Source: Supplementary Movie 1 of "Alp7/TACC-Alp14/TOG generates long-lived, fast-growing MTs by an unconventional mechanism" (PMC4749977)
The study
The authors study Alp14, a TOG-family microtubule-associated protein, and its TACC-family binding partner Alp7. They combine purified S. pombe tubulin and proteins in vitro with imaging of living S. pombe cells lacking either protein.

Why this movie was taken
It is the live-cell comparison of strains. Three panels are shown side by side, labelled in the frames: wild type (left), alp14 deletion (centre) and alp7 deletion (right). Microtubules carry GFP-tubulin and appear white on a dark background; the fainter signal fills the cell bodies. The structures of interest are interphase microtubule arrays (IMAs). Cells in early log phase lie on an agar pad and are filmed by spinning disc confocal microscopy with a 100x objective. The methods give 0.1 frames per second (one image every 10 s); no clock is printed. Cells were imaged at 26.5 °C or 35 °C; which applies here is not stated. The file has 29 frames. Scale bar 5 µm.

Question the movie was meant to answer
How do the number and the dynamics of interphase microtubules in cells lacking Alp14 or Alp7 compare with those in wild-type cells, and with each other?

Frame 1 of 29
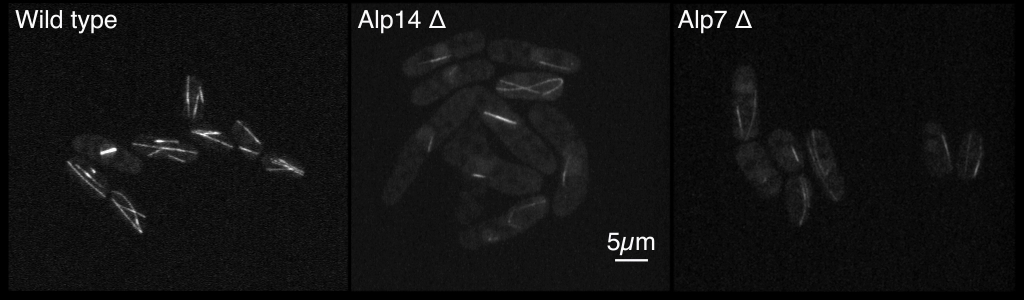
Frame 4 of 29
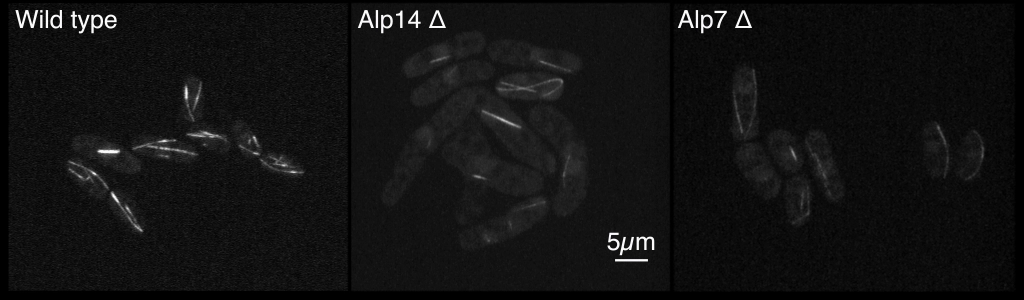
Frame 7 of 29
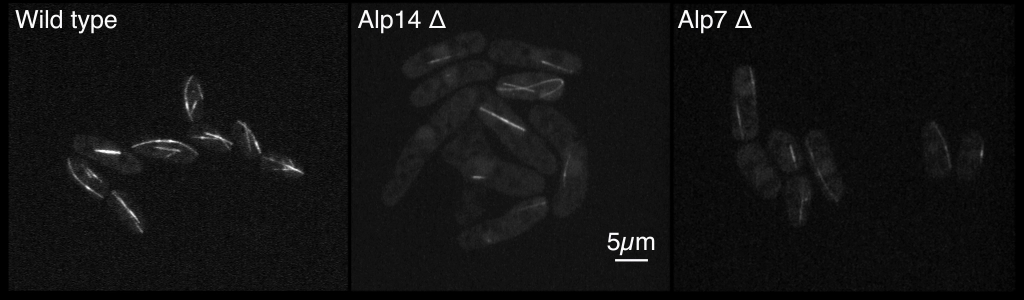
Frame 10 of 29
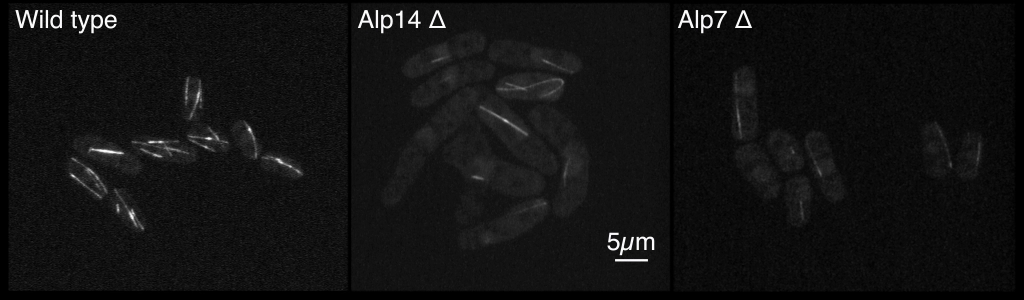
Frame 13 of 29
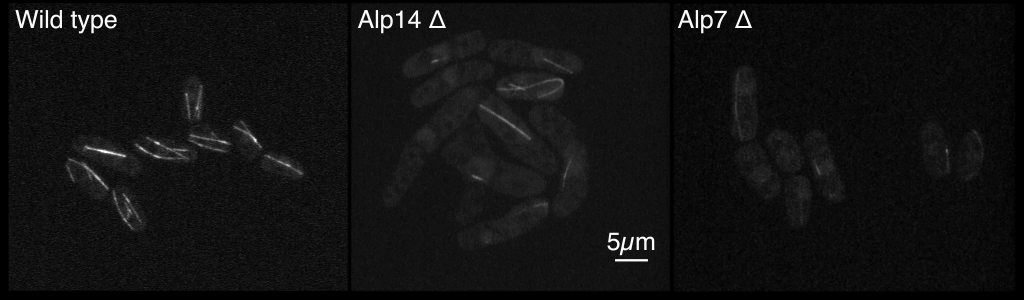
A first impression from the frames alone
Anaphase spindle lengthens briskly without Alp14 while interphase bundles barely change. Seen: the alp14Δ spindle grows from about 5 to 11-12 µm and, over its first 120 s, lengthens at about 2 µm/min by eye. That is close to the wild-type spindle over similar lengths. In the same field, interphase bundle ends move at under 1 µm/min. Inference: anaphase B needs microtubule growth or sliding at the midzone that may be largely independent of Alp14, so the polymerase requirement could depend on cell-cycle stage. The shared field controls for frame interval and temperature. Only one spindle per strain is present.

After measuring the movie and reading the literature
One spindle elongates normally without Alp14
In the one dividing fission yeast cell filmed without the microtubule-growth factor Alp14, the spindle lengthened about as fast as the one wild-type spindle filmed, while most interphase microtubule ends in neighbouring mutant cells hardly moved; why was not tested, but motor-driven sliding and the long pauses the paper already plots would be enough.

First, what could not be tested: whether equality with wild type holds beyond one spindle per strain, and what drives elongation. That needs many cells under one calibration, and bleach marks. Neither is possible here.

Fission yeast lacking the microtubule polymerase Alp14 have few, sluggish interphase microtubules. In this field, one alp14Δ spindle nevertheless elongates briskly. It lengthens from 4.8 to 8.8 µm in 12 frames (2.25±0.07 µm/min at 10 s per frame), slows to about 1.1 µm/min, and reaches 11.7 µm before breaking down. Over 5-8.5 µm it runs at 2.42±0.08 against 2.12±0.10 µm/min for the one wild-type spindle. Of 13 usable neighbouring interphase ends, 12 drift at 0.62 µm/min or less. Against a blanket 'under 1 µm/min', one tip shrinks at 1.2, a crossing bundle at about 1, and one bundle vanishes. Motion would have been seen: wild-type arrays rearrange every frame.

The interpretation goes further than this. Pole separation and end growth are different processes. Elongation at 2.2 µm/min needs about 1.1 µm/min of growth per half-spindle, while the source paper plots alp14Δ interphase growth phases at about 4.6 µm/min. Neighbours look static because alp14Δ ends are paused about 65% of the time in the same figure; the plotted values average to roughly 0.4 µm/min (my arithmetic). The interphase half is thus already in Fig. 1, and the contrast does not show a stage-dependent polymerase requirement. Sliding-limited elongation is the likeliest cause, but it is inferred.

Published work leans both ways. Wild-type anaphase plus ends grow slower than interphase ends, which favours sliding control. Yet in monopolar cells, deleting alp14 significantly slows anaphase bundle growth, though less than deleting dis1. That is the nearest result I opened; what remains new is a single bipolar alp14Δ rate. Two older papers likely to contain one were closed.

Calibration weakens the wild-type comparison. Elongation here is nearly twice published values of about 1.2 µm/min, and the plotted wild-type interphase growth (12 µm/min) is four times the 50 nm/s in the paper's text. A longer real interval would explain both, but this is inference. Panels were resampled differently and only one carries a bar. Pole motion was asymmetric, slower toward the cell end. The contrast within the alp14Δ field survives these points.

Verdict: a real event, 1 of 1 alp14Δ spindle, with an ordinary explanation available; an expected case rather than evidence for a new rule.

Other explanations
These can overlap, so the figures do not sum to 100%.
1) Stage-specific need for Alp14 polymerase (first reader), about 10% in the strong form that Alp14 does not matter for anaphase growth. For: matched rates in one pair. Against: deleting alp14 significantly reduces anaphase B bundle growth in monopolar cut7-24 cells, though less than dis1 deletion.
2) Dis1 compensates in mitosis, about 30% that it contributes. For: alp14Δ dis1Δ is lethal. Papers conflict on dis1Δ elongation: slower, normal. Untested here.
3) Calibration or sampling makes the alp14Δ/WT equality false, about 30%. Only the alp14Δ panel has a bar; temperature, magnification or interval could differ. For: panels resampled differently; about 2.1 µm/min in WT is fast against published 1.16-1.2; the paper's text gives interphase growth of about 50 nm/s (3 µm/min) but Fig. 1D plots 12 µm/min. A true interval above 10 s fits both; a 35 °C recording could raise the spindle rate. Against: apparent spindle widths agree (2-2.5 px). The contrast inside the alp14Δ field is not affected by panel calibration.
4) A mildly affected cell seen only from 4.8 µm on; earlier mitotic defects unsampled. Cannot be excluded.

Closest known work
Nearest: PMC8205488 (Krüger 2021; opened, passages): alp14Δ, alp7Δ, dis1Δ tested for anaphase B bundle growth in monopolar cut7-24 cells at 37 °C; alp14Δ significantly reduced velocity, less than dis1Δ. Same question; differs in being monopolar, without sliding. Left as new: only the elongation rate of one bipolar alp14Δ spindle beside its interphase neighbours.
PMC6765184 (Pinder 2019; opened, passages): dis1Δ anaphase B normal (1.18 vs WT 1.16 µm/min). Same logic, other TOG.
PMC9018073 (Lera-Ramirez 2022; opened, passages): WT anaphase plus ends 1.6 then 0.67 µm/min, slower than interphase; no alp14Δ in passages read.
PMC6834199 (2019; opened, passages): alp14Δ short spindles (1.5 µm), raised mitotic index at 36 °C; no anaphase B rate in passages read.
PMC6325904 (2018; opened, passages): alp14Δ rescues cut7-22; no elongation rate in passages read.
PMC10823497 (opened, passages): WT anaphase B speed rises with temperature to 35 °C.
Not openable: PMC3408415 (Al-Bassam 2012) and PMC125509 (Garcia 2001), which may hold this rate.

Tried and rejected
WT ends after f21 (jumps of 1-4 µm) and alp14Δ ends after f26 (spindle breakdown) excluded. First interphase kymographs used wrong coordinates; repeated in a check. Automatic ends of the crossing bundle, TR and long-left are unreliable and were judged by eye. Noise-variance periodicity gave no resampling ratio; cell size as a scale check failed because cells touch.

